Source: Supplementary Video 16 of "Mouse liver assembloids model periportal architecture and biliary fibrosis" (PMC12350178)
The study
The authors combine adult mouse hepatocyte organoids, cholangiocytes (bile duct cells) and portal mesenchymal cells into 3D assembloids in Matrigel, to model the liver region where hepatocyte bile canaliculi meet the bile duct. Adding ten times more mesenchymal cells gives the condition called fibrotic-like.

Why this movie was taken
To follow cholyl-L-lysyl-fluorescein (CLF), a fluorescent bile acid analogue, in live fibrotic-like assembloids. CLF is in pseudo-colour (blue low, through cyan, yellow and red, to white high); cholangiocytes are magenta (tdTomato). The caption also lists mesenchyme nuclei (GFP, green) and brightfield, but neither is evident in the first and last frames. Methods for such imaging describe a light-sheet microscope, with CLF added one frame after the start. Single panel; printed clock 0 to 1395 min, apparently about 15 min per step. Scale bar 50 µm.

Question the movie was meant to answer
Where and when does CLF signal appear in these assembloids, and how is it placed relative to the cholangiocytes?

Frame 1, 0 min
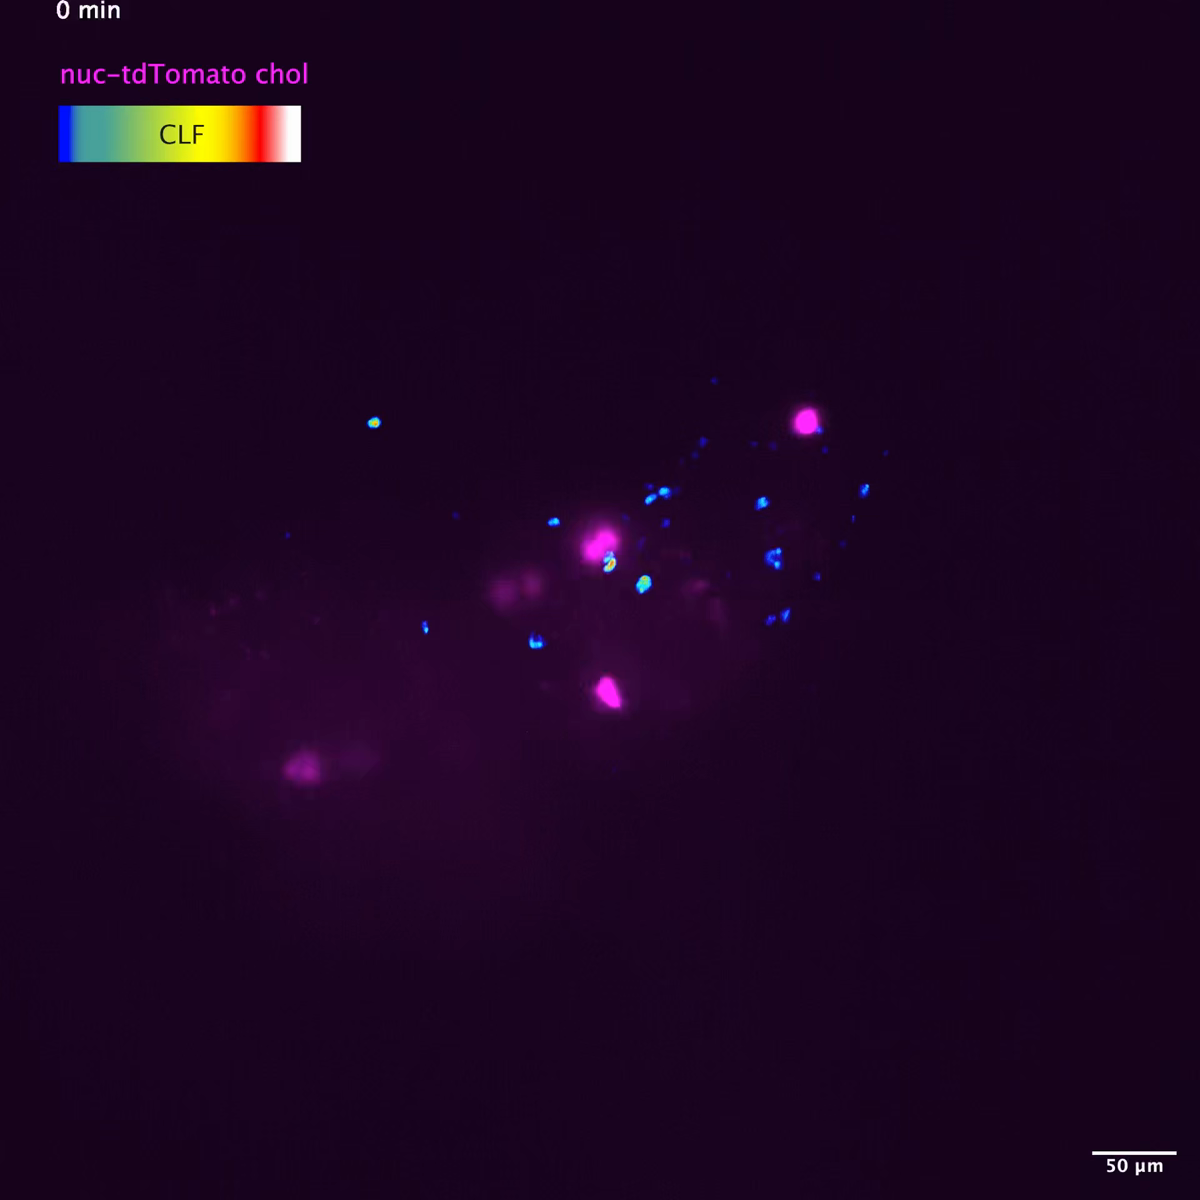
This assembloid rebuilds the liver's periportal border, where hepatocytes hand bile over to the bile duct. In liver, hepatocytes take up bile acids across their blood-facing membrane (NTCP and OATP carriers) and pump them through BSEP and MRP2 into canaliculi, sealed channels between neighbouring hepatocytes that drain into cholangiocyte-lined ducts. Portal mesenchyme supports that junction; here it is in tenfold excess, mimicking fibrosis, which may disturb the connection. CLF tests the route: signal in thin, branching lines between hepatocytes would indicate canalicular export, and signal in a cholangiocyte-bordered lumen would suggest drainage into a duct.

At the start, no such network is visible. The cholangiocytes are few and scattered, as compact tdTomato bodies roughly 15–20 µm across, some blurred by depth, with no duct-like ring in this view. Their shape fits nuclei or rounded small cells better than membrane outlines. Hepatocytes are unlabelled, so their borders cannot be placed.

The CLF channel already contains isolated spots, up to about 10 µm, one touching a cholangiocyte. If CLF was added after this frame, these are background: probably autofluorescent debris or granules, or mesenchymal nuclear GFP, which overlaps fluorescein spectrally. Spots here are therefore the baseline, and only later gains can be credited to CLF.

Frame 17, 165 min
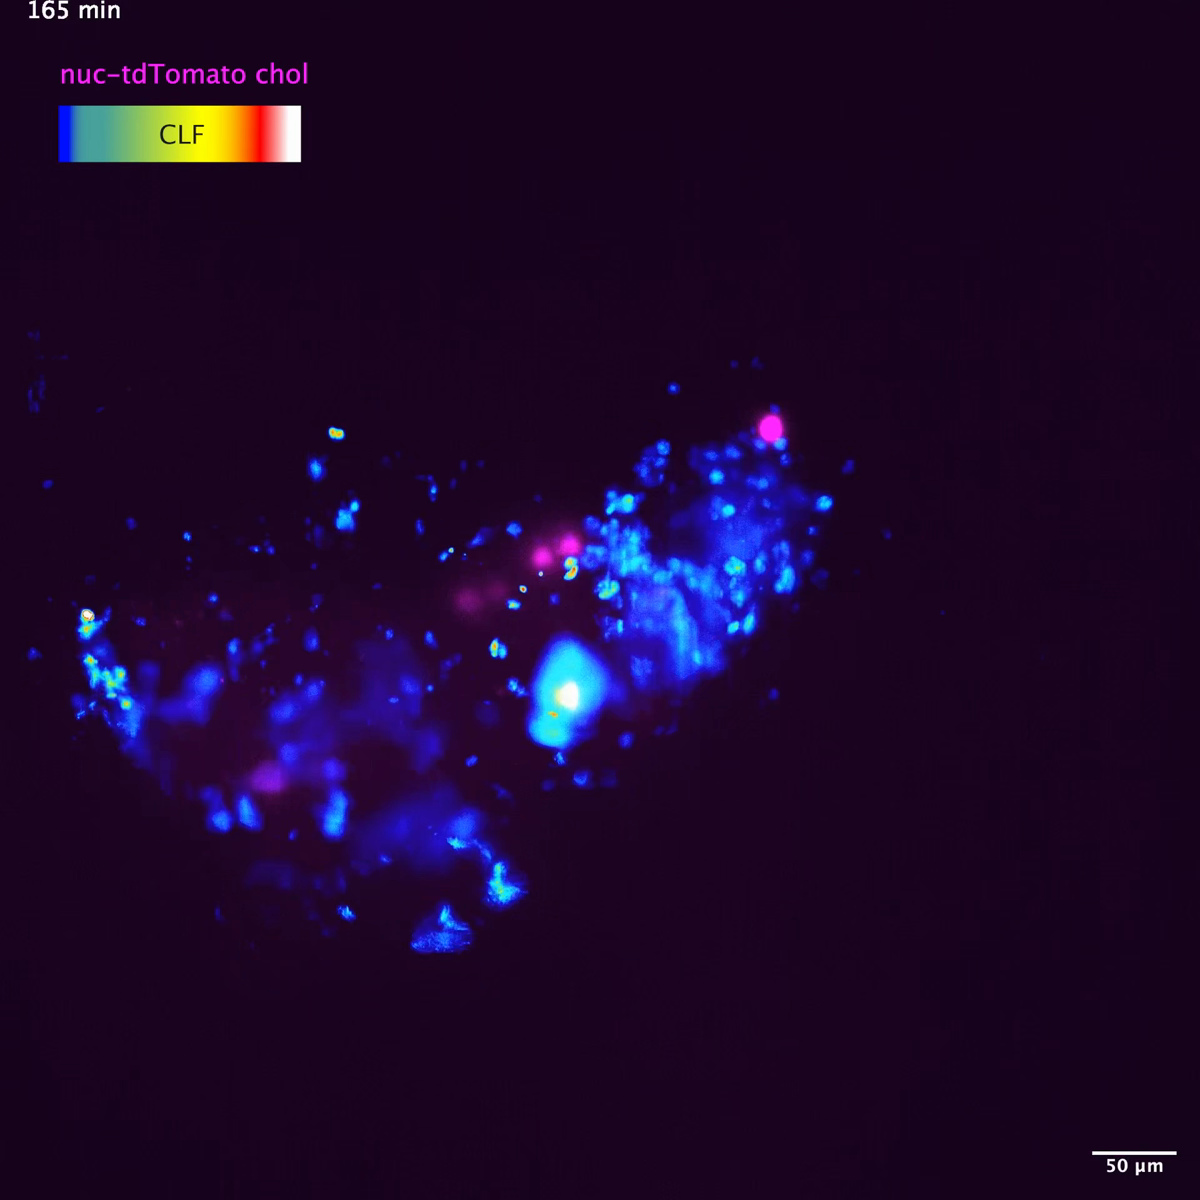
The assembloid is now accumulating CLF, slowly at first and then quickly. Little is gained before about 45 min. Between 60 and 75 min patches appear at the outer margins, and between 105 and 165 min signal spreads through much of the tissue. This edge-first order fits dye diffusing in through Matrigel: in rat hepatocytes, a collagen overlay delayed entry of fluorescent dyes (PMC4332201). Weak uptake could add delay, since the same study's hepatocyte-only organoids show CLF in thin lines by 20 min.

In the most heavily loaded lobe, diffuse signal mixes with many compact spots, mostly about 4–9 µm across. The diffuse part suggests dye inside cells, probably hepatocytes. The spots look too large for single transport vesicles, so closed canalicular pockets, vesicle clusters or small dye-binding cell remnants are likelier. No thin branching network links them.

One cholangiocyte stands out: from about 90 min CLF fills a smooth body around its tdTomato spot, about 45 by 65 µm by 165 min, which supports a nuclear label. This could be uptake, a leaky dying cell, or a lumen lying above or below it. Other cholangiocytes remain largely free of CLF, so drainage into a duct is not shown.

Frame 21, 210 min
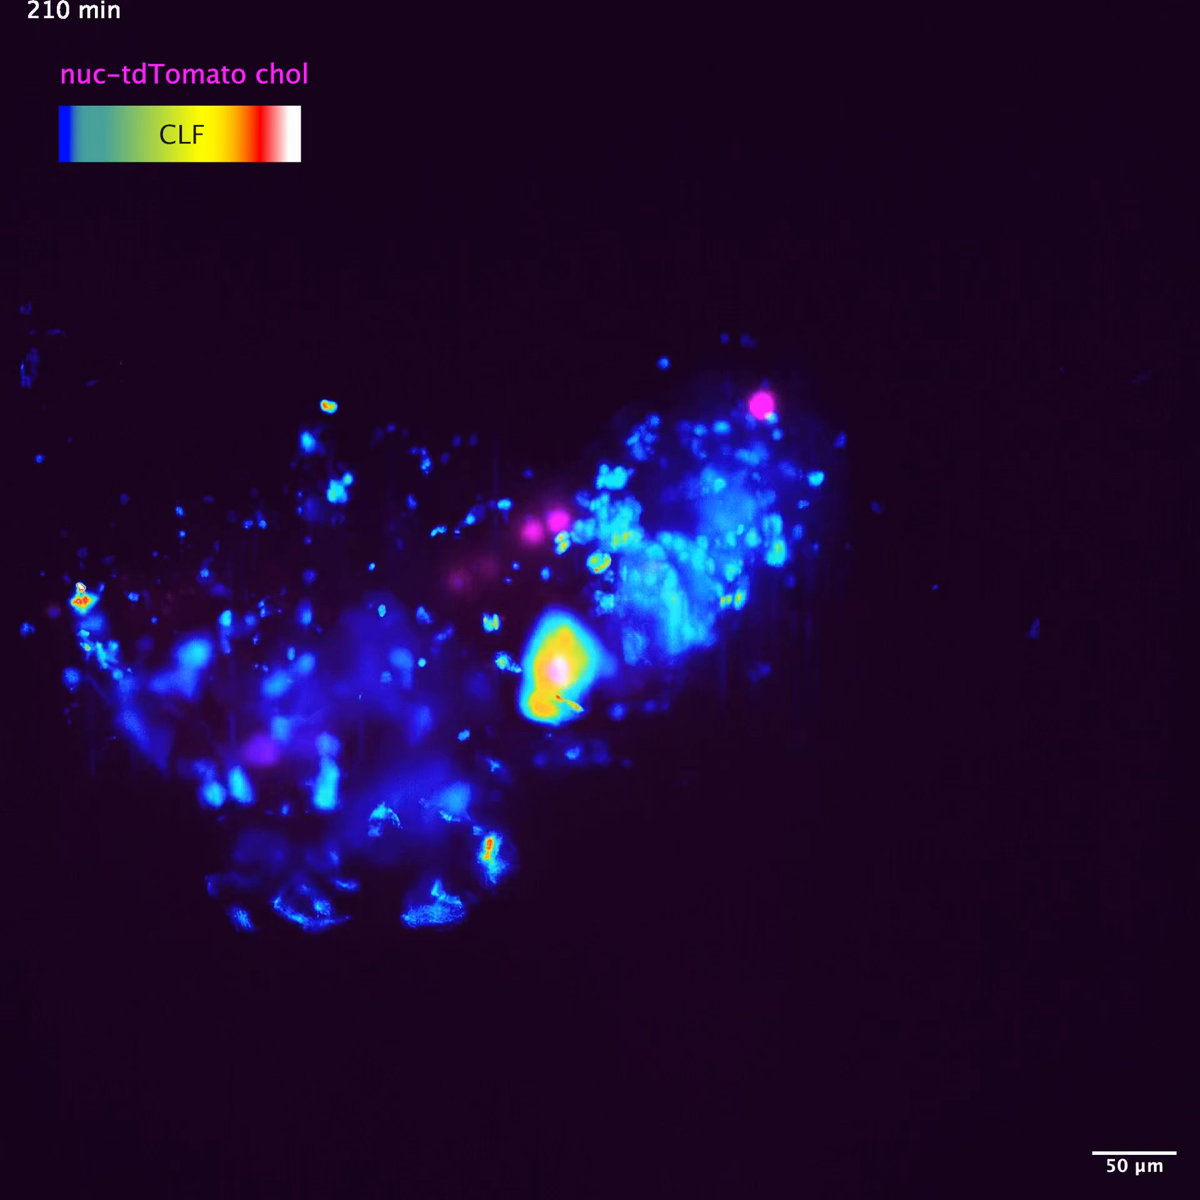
The assembloid keeps loading CLF, and the dye stays concentrated in the same compartments rather than spreading into a connected bile route. The surrounding gel remains dark on this display while the tissue brightens, so cells or enclosed spaces are probably retaining CLF above its level outside.

The body around the one cholangiocyte gains most, rising steadily from 180 to 210 min with almost no change in size. That fits a bounded compartment filling up. At about 45 by 65 µm it is too large for a typical single cholangiocyte, so a cell cluster, a swollen dying cell or a closed lumen is more likely. Only one tdTomato nucleus overlies it, centrally, so a cholangiocyte-lined lumen remains unproven.

The loaded lobe also brightens, but its puncta still do not join into canaliculus-like lines. Curved patches emerge at the outer margin, possibly flattened cells taking up or binding dye, though the drifting tissue may have brought some into view. The other cholangiocytes still gain little CLF.

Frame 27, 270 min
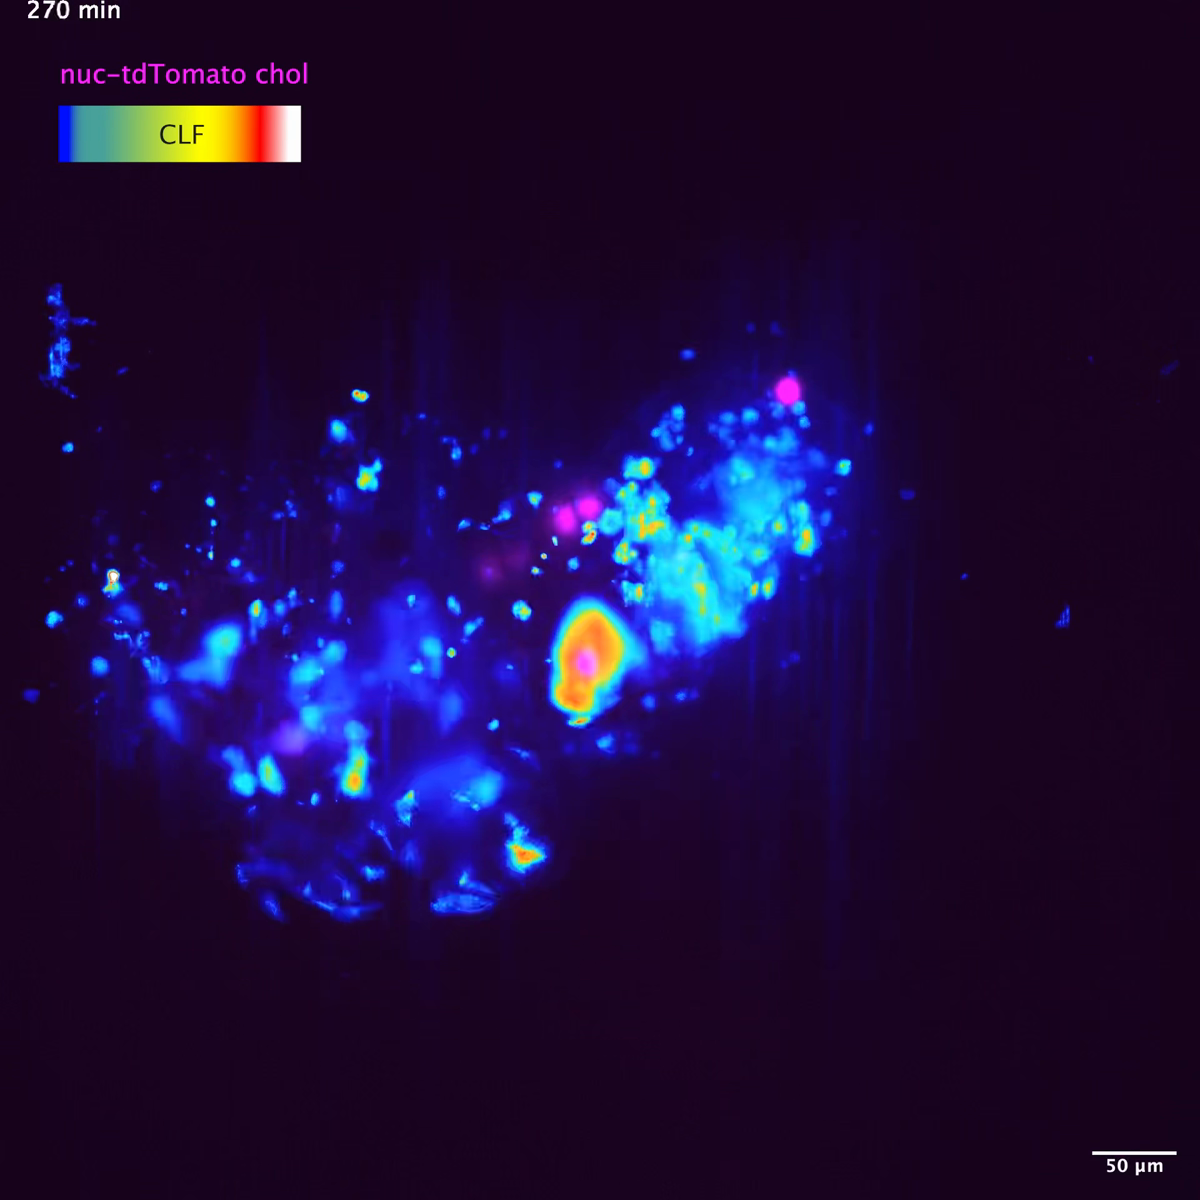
The assembloid is still taking in CLF faster than it loses it, and it holds the dye locally instead of moving it along a visible bile route. The body around the one cholangiocyte brightens fastest up to about 240 min and more slowly afterwards, with little change in size. Its interior is now fairly even, which fits a fluid-filled space or a permeable cell mass whose contents bind dye better than separate loaded vesicles.

In the heavily loaded lobe, both the diffuse signal and the compact spots intensify, and no thin line connects the spots. If these are hepatocytes, uptake probably exceeds export, or export ends in closed pockets. In the study's ordinary assembloids, CLF instead lies in thin branching lines that reach a cholangiocyte lumen. One movie of each kind cannot show that excess mesenchyme causes the difference. Compact patches in the other lobe also brighten.

The paired cholangiocytes beside the loaded lobe stay CLF-poor; the bright punctum touching them was already present before the dye, so it is not evidence of drainage. The curved marginal patches brighten and fade as the tissue drifts, so they are weak evidence of uptake.

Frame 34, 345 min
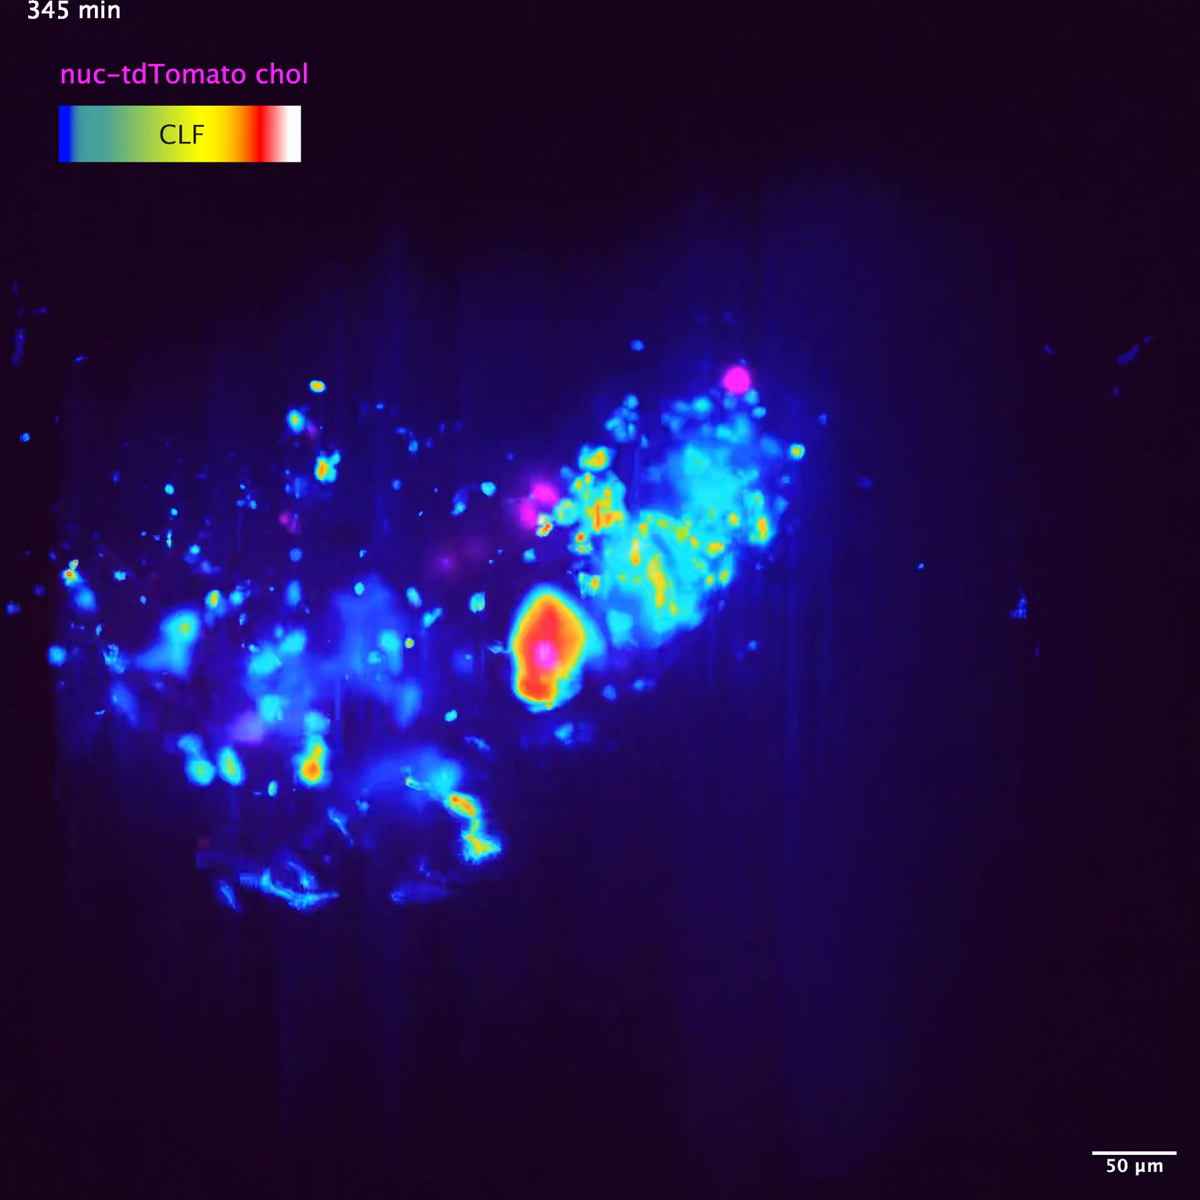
The assembloid is still gaining CLF, with no visible drainage. The body around the one cholangiocyte keeps brightening, only slightly now, while its outline hardly changes, so a bounded compartment is concentrating dye rather than swelling.

In the heavily loaded lobe, the diffuse signal changes little. A streak about 25 µm long and 7 µm wide becomes clearer among the compact spots. It could be a short dilated canalicular segment or a loaded cell edge, but it joins no network and reaches no tdTomato cell.

In the other lobe, a compact patch becomes a chain about 40 µm long, with its brightest part shifting toward a neighbouring diffuse patch. CLF moving along a channel could do this, but so could a tilted cell or strand passing through the imaged plane. The paired cholangiocytes shift relative to each other and faint new tdTomato spots appear, which favours tissue movement.

The gel is now faintly hazy, from free CLF or scattered light.

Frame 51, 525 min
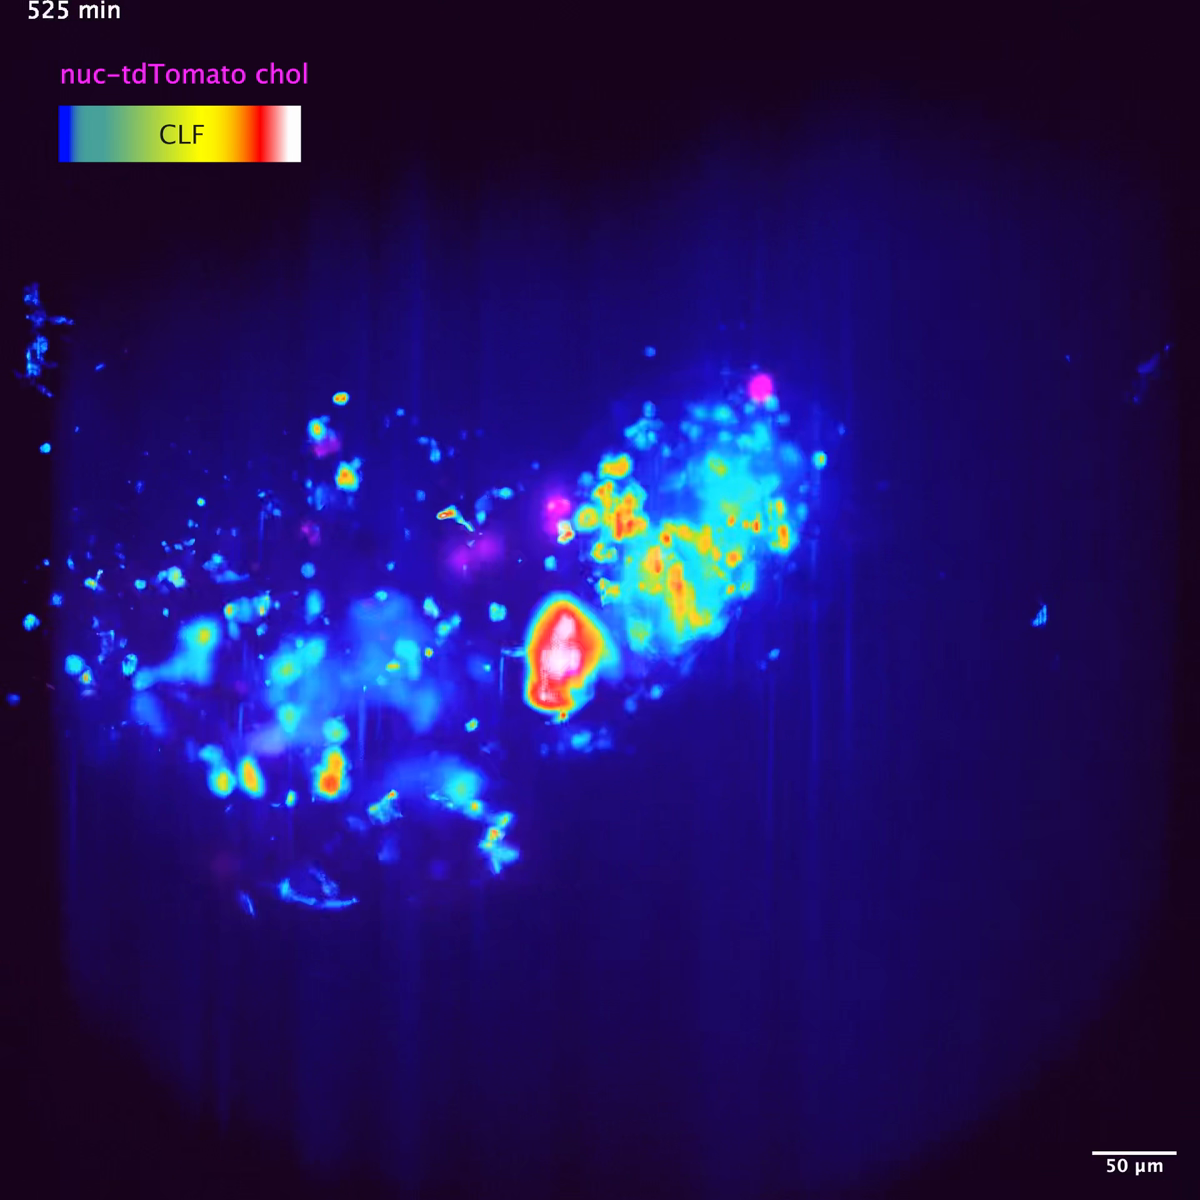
The assembloid keeps accumulating CLF, but more slowly and still without a visible route to a duct. The body around the one cholangiocyte gains a core near the top of the scale from about 375 min, and the core broadens by 525 min while the outline holds. The core extends beyond the tdTomato spot, so overlap of the two signals cannot explain all of it; more dye entry, or binding in the thickest part, probably contributes. The tdTomato spot also drifts slowly off centre, to about 10 µm by 525 min, so it need not belong to the body.

In the heavily loaded lobe, the spots intensify and crowd together, and the streak grows to about 30–40 µm long. At roughly 10 µm wide, it is too broad for a normal canaliculus; dilated closed pockets or loaded cells fit better. No branching network forms.

The chain in the other lobe thins and stretches by 405 min, fades by 465 min and is only fragments by 525 min, without its neighbouring patch brightening lastingly. That weakens the channel idea and favours a moving cell or strand.

Haze in the gel rises too, so free dye or scatter may account for part of the faint, diffuse gains. Most other cholangiocytes remain CLF-poor.

